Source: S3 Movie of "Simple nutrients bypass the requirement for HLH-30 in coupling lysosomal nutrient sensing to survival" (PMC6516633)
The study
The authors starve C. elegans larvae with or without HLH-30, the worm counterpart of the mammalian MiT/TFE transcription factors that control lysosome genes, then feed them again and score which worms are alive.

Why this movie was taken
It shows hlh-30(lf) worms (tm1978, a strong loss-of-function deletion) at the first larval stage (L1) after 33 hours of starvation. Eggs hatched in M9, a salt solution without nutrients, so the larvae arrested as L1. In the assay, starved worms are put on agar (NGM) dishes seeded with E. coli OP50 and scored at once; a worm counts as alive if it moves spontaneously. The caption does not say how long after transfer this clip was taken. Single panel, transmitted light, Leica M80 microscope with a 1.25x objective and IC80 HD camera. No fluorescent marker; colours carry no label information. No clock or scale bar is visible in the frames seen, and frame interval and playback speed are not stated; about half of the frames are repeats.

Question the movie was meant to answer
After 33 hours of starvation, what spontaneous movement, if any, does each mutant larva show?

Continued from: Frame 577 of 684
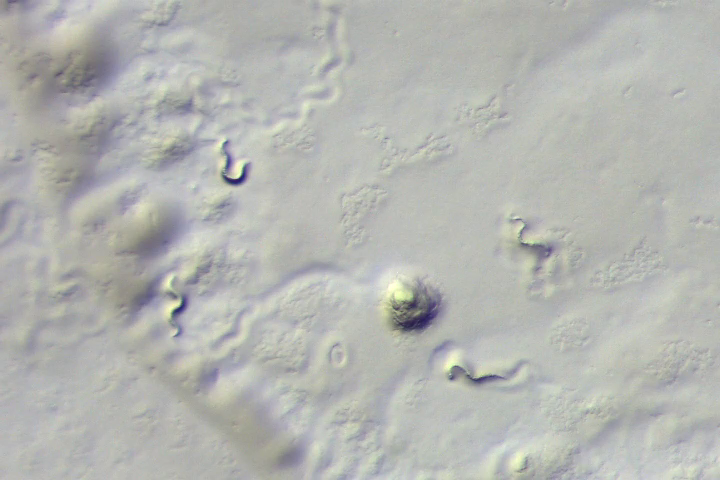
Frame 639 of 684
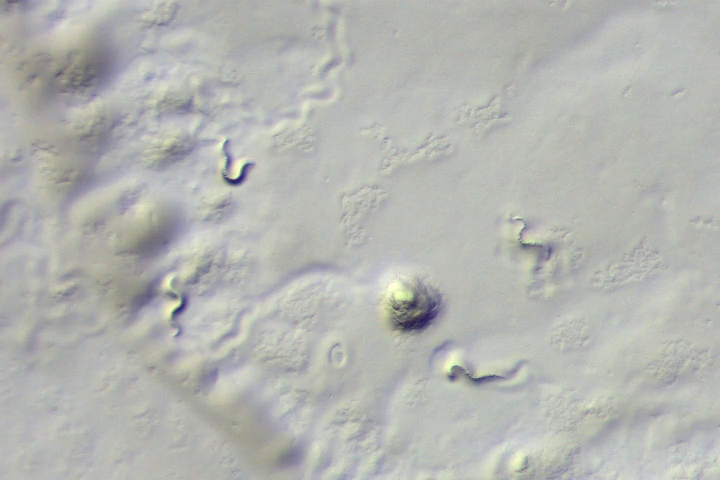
The hooked larva enlarges the counter-bend at its leading tip and creeps forward again, by about 2% of a body length. The new bend and the renewed slide come together, as in crawling, where the head lays down a bend and the body follows into it. Muscle on the side opposite the original curl is therefore probably contracting and contributing to a weak wave.

The larva in the granular patch continues back toward its lower end, which extends and bends downward again, retracing part of the ground it gave up. The worm beside the mound closes its arch farther into a curl. The hooked larva's neighbour keeps the opposite curve it had reached, with only slight change.

Two mutants are thus creeping and a third is bending, all very slowly. They probably count as alive on these movements alone. Whether lack of fuel, quiescence or damage limits the force and frequency of their waves is not shown.

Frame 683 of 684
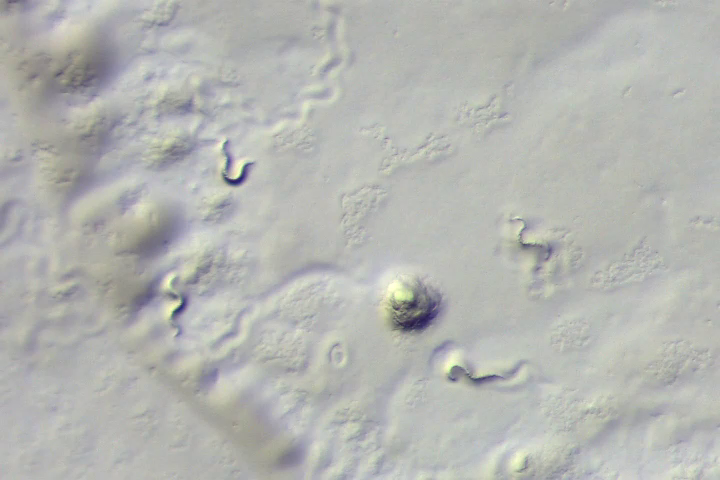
The hooked larva's counter-bend reaches its greatest extent around the middle of the interval and eases back slightly by the end, so its head muscles are still working although its body has almost stopped advancing. The larva beside the mound turns the tip of its arch under into a curl. In the granular patch the worm slows to a near hold with its lower end extended, and the hooked larva's neighbour keeps its curve with only slight change.

Across the clip all four starved *hlh-30* mutants move without visible stimulation, so all four probably count as alive at this point. The hooked larva crawls forward about a sixth of a body length in all. The granular-patch worm creeps about an eighth one way and part of the way back, the worm beside the mound slips a few per cent each way, and the neighbour makes one slow head sweep with almost no travel. Poor use of stored fuel without HLH-30 could explain such weak output, but so could quiescence or damage. The clip alone has no wild-type or fed worms for comparison.

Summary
A *C. elegans* larva crawls when motor neurons contract body-wall muscle alternately on its two sides, sending bends along the body. HLH-30 is known from other work to support autophagy and lipid breakdown during starvation, and added fatty acids prevent the early death of starved *hlh-30* worms (PMC8045935). All four starved *hlh-30* mutants here move without visible stimulation, very slowly and out of step with one another.

The hooked larva crawls along its own path, curled end first, by about an eighth of a body length up to frame 209. It then nearly stops and sweeps that end: the curl flattens by 275, opens by 321–339, closes partly by 371, and bends the opposite way between 577 and 655, when it also creeps forward again. Its neighbour hooks its upper end by 163, straightens it by 481 and curves it to the other side by 577. The larva beside the mound slips toward its tapering end until about 231, arches the other end by 275–321, then slides back and closes the arch into a curl by 683. The larva in the granular patch is almost still until about 215, creeps toward its upper end by about an eighth of a body length by 421, rests, and moves partly back after 531. Frame numbers stand in for times, as playback speed is unknown.

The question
The movie answers it for these four worms: after 33 hours of starvation each still moves spontaneously, so all four probably count as alive. One crawls slowly, one creeps each way, one slips and curls, and one mostly sweeps an end. The hooked larva is clearest (frames 1, 209, 321, 683), then the granular-patch larva (209, 275, 399, 639), the neighbour (1, 163, 481, 577) and the larva beside the mound (231, 321, 577). Another study found that few *hlh-30(tm1978)* L1s survived 8 hours without food and none survived 48 hours (PMC7188304), so movement at 33 hours suggests that survival time depends on conditions.

In the study's clip of wild-type L1s starved equally long, the worms reshape about two to three times more body area over the same number of frames. If both clips run at the same rate, the mutants are weaker, though still mobile. Four worms from one clip, without fed or HLH-30-rescued larvae, cannot assign that weakness to loss of HLH-30. Nor does movement now predict recovery: the three *hlh-30* worms examined in the study's clip after 48 hours on bacteria show no movement.

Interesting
1. The hooked and granular-patch larvae slide through bends that stay fixed on the agar, so they still drive a full travelling wave, and the granular-patch larva reverses direction. Confidence: high for the sliding, moderate for which way is forward, because heads are not marked. Test: mark heads and track body midlines at a known frame rate.

2. Bending is strongest at one end and often occurs without a body wave. Head circuits may outlast mid-body drive, or weak muscle may not overcome surface resistance. Confidence: moderate for the pattern, low for the cause. Test: image calcium in motor neurons and muscle, and compare worms on agar with worms swimming in liquid.

3. Long rests separate the movements, most clearly in the granular-patch larva. Wild-type arrested L1s sleep about a third of the time, and blue light rouses them (PMC6264389), so rest may be sleep; low fuel could look the same. Confidence: low. Test: stimulate resting worms with blue light, measure ATP, and follow fed, wild-type and HLH-30-rescued larvae.

